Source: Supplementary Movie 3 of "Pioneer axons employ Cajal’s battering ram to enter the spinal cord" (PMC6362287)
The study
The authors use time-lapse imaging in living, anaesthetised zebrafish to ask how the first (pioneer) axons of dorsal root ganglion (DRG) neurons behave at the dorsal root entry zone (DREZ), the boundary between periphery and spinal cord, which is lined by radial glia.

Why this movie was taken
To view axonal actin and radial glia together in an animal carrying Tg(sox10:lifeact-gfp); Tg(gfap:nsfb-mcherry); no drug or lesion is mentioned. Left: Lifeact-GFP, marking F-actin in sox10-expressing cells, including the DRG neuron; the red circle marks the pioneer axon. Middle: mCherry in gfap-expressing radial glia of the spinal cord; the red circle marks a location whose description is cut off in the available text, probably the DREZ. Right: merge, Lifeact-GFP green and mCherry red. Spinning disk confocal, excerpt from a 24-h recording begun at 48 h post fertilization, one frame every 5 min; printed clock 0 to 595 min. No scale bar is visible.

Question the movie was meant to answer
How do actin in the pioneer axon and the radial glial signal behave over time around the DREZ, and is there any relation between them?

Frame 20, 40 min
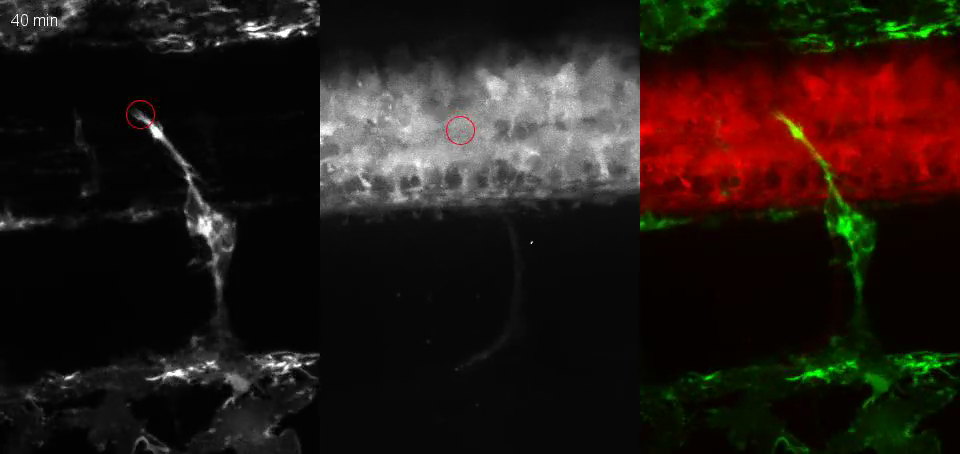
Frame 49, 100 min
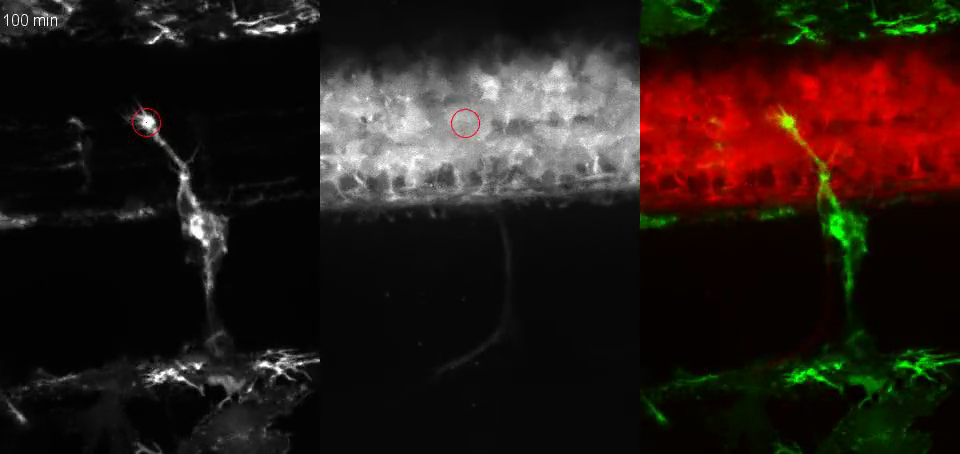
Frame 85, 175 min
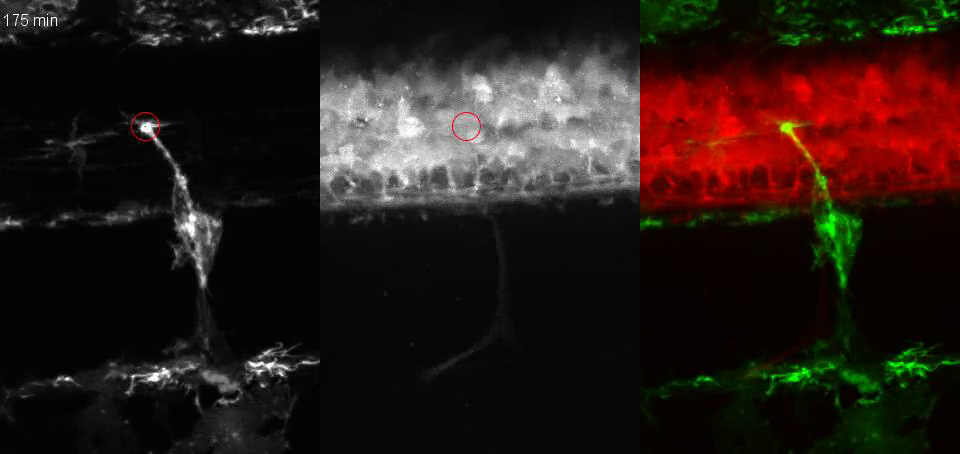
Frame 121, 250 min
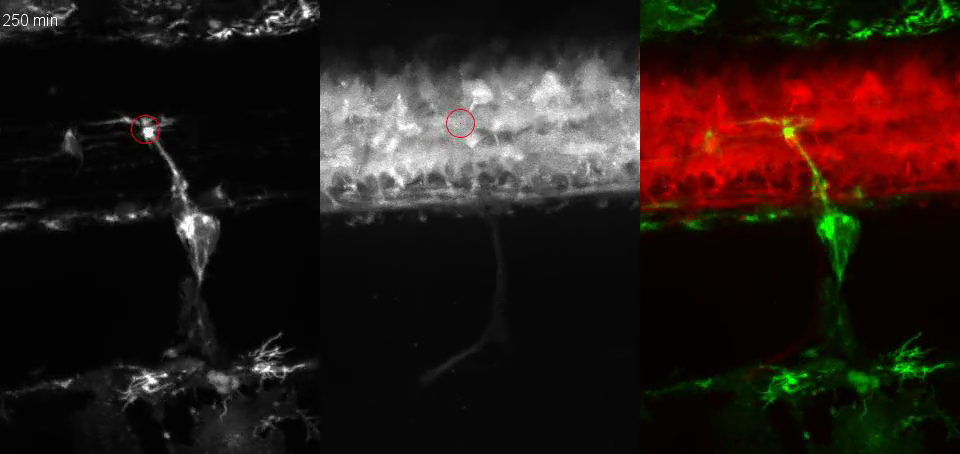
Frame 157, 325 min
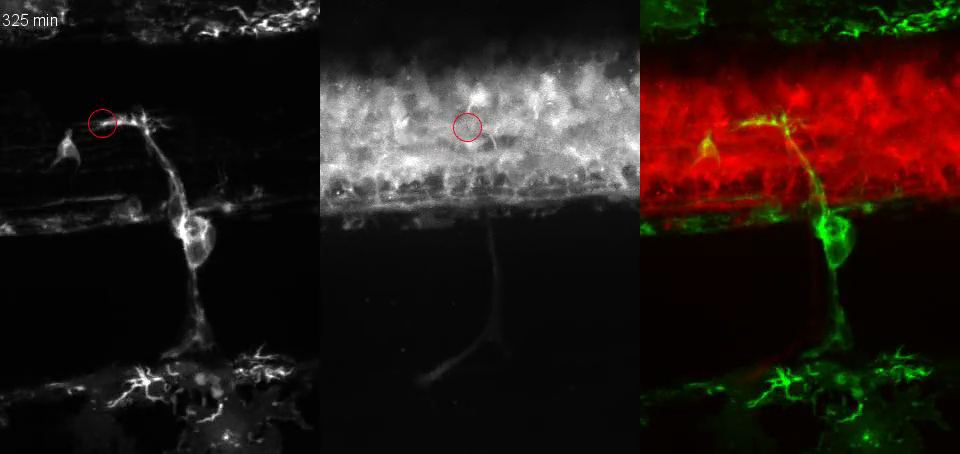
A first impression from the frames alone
The actin knot separates from the exploring tip and sits ventral to the arms leaving the axon. Frames: after about 120 min the compact Lifeact knot slips toward the ganglion. At 220-255 min it lies below the level where thin longitudinal arms leave the axon, so the brightest actin is no longer at the most advanced protrusion. Knowledge: an ordinary paused growth cone usually keeps its dense actin at the base of its own leading filopodia. Inference: the arms may already be past the boundary while the knot stays at the crossing point like a collar. Alternatively, the knot retracts under shaft tension and leaves adherent filopodia behind. This geometry could date entry to before the knot disperses at about 260 min, earlier than a rule of 'knot gone, then entry' would give.

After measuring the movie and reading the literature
Actin knot trails as axon arms sprout ahead
In two of two measured sensory axons at the edge of the fish spinal cord, the dense ball of actin ended up behind the sprouting new branches, on the cell-body side, before it disappeared; whether those branches were already inside the cord could not be tested.

What could not be tested comes first. The interesting reading, that the arms are already inside the cord while the knot sits at the crossing point, needs depth. The z-stacks are not available, and Movie 4's orthogonal view places knot, arms and the later, entered axon all on the glial line to within a pixel or two. Two further depth measures disagree. Tension needs a cut that was not made.

What is seen: when a pioneer sensory axon reaches the cord it gathers F-actin into a dense knot. In this movie, after cord drift is removed, the knot slid about 9.5 px towards the ganglion between 120 and 255 min (7 px if counted from 100 min), and its gap behind the anterior process grew from about 2 to 12-13 px, one knot width. Cord drift was under 3 px. Most of the gap is knot movement; the anterior arm rose only after 180 min. The posterior gap also ended near 12 px, but in a jump. The knot nearly vanished at 200 min and re-formed before its final loss by 260 min. The arm level stayed occupied and became the central axon.

It repeats in the one other axon measured. In Movie 2 the gap to the left process widened from 4 px (file frame 105) to about 20 px (frame 165) before the knot dissolved. Two cautions: the gap was already 16 px at frame 97, when leading filopodia preceded the knot, so a gap alone is not specific to late entry; and the right-side gap was variable (7-16 px). Movie 4 looks similar by eye. In Movie 7 I saw no clean separation; Movies 1 and 5 were uninformative. So the claim is: two of two measured untreated axons bifurcated before the knot was lost.

By the paper's own rule, entry is scored as bifurcation, so under that rule entry begins while the knot persists. This does not show that the arms had crossed the glia. A paused growth cone turning into a branch point, or tension drawing the core back, explains the pictures equally well.

The paper partly contains this: Fig. 3a shows side processes around the knot and later an entry box below the branches. In the passages read it describes the knot as central and near the tip, mean 2.2 um over a fixed window. Figs 6 and 7 and Movies 6 and 8 were not opened. The most relevant later paper was unavailable. This is a real, modest refinement of a known structure; its cause is open.

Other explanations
1. Tension or rearward flow draws the actin core back while adherent filopodia stay (about 40%; may co-exist with the best explanation). For: slide along the shaft in 2 of 2 measured axons. No cut was made; untested.
2. Ordinary bifurcation of a paused growth cone: the core becomes the branch point, with no invasive meaning (about 40%). For: the geometry alone. Against: the paper finds knots in 100% of non-lesioned and 33% of lesioned DREZ (Fig. 4c), though this does not address the late position.
3. Drift or projection (about 7%). Against: survives red-channel registration. The gap itself is drift-free in both movies. A lateral projection could still hide a depth change.
4. Arms belong to the neighbouring sox10+ cell (about 5%). Its lines are separate and more ventral.
5. Saturation: cannot explain a position change.

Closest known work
Nearest, opened: PMC6362287 (source). Same knot and axons, places the concentrate at the tip during entry. Left as new: the late, roughly one-knot-width lag behind the forming branches, measured in two axons. Also opened by keyword: PMC6996490 (regenerating DRG axons, repeated short actin peaks; no position relative to branches in passages read), PMC9207214 (uses the actin structures to mark entry; oligodendrocyte-lineage processes reach the DREZ about 4 h after entry), PMC12885379 (invadopodia duration in regeneration). PMC8336704 (Kikel-Coury 2021): not in the open collection, so it could already show this. PMC3549987 (search abstract only): zebrafish motor axons branch by growth-cone bifurcation.

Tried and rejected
Drift as the cause of the slide in the main movie (red-channel registration). Depth from Movie 4 by three measures: they disagree, and entered axons are not resolved from the glial line, so no conclusion. Movie 5 as a no-knot control: too dim at the scaling used. Movie 7: multiple processes, not measured. Movie 2 has no second channel and was not drift-corrected, so only its gap, not its absolute slide, is relied on. Clocks of Movies 2 and 4 look unreliable (Movie 4 reaches 2445 min in a 24-h recording), so durations are not compared.

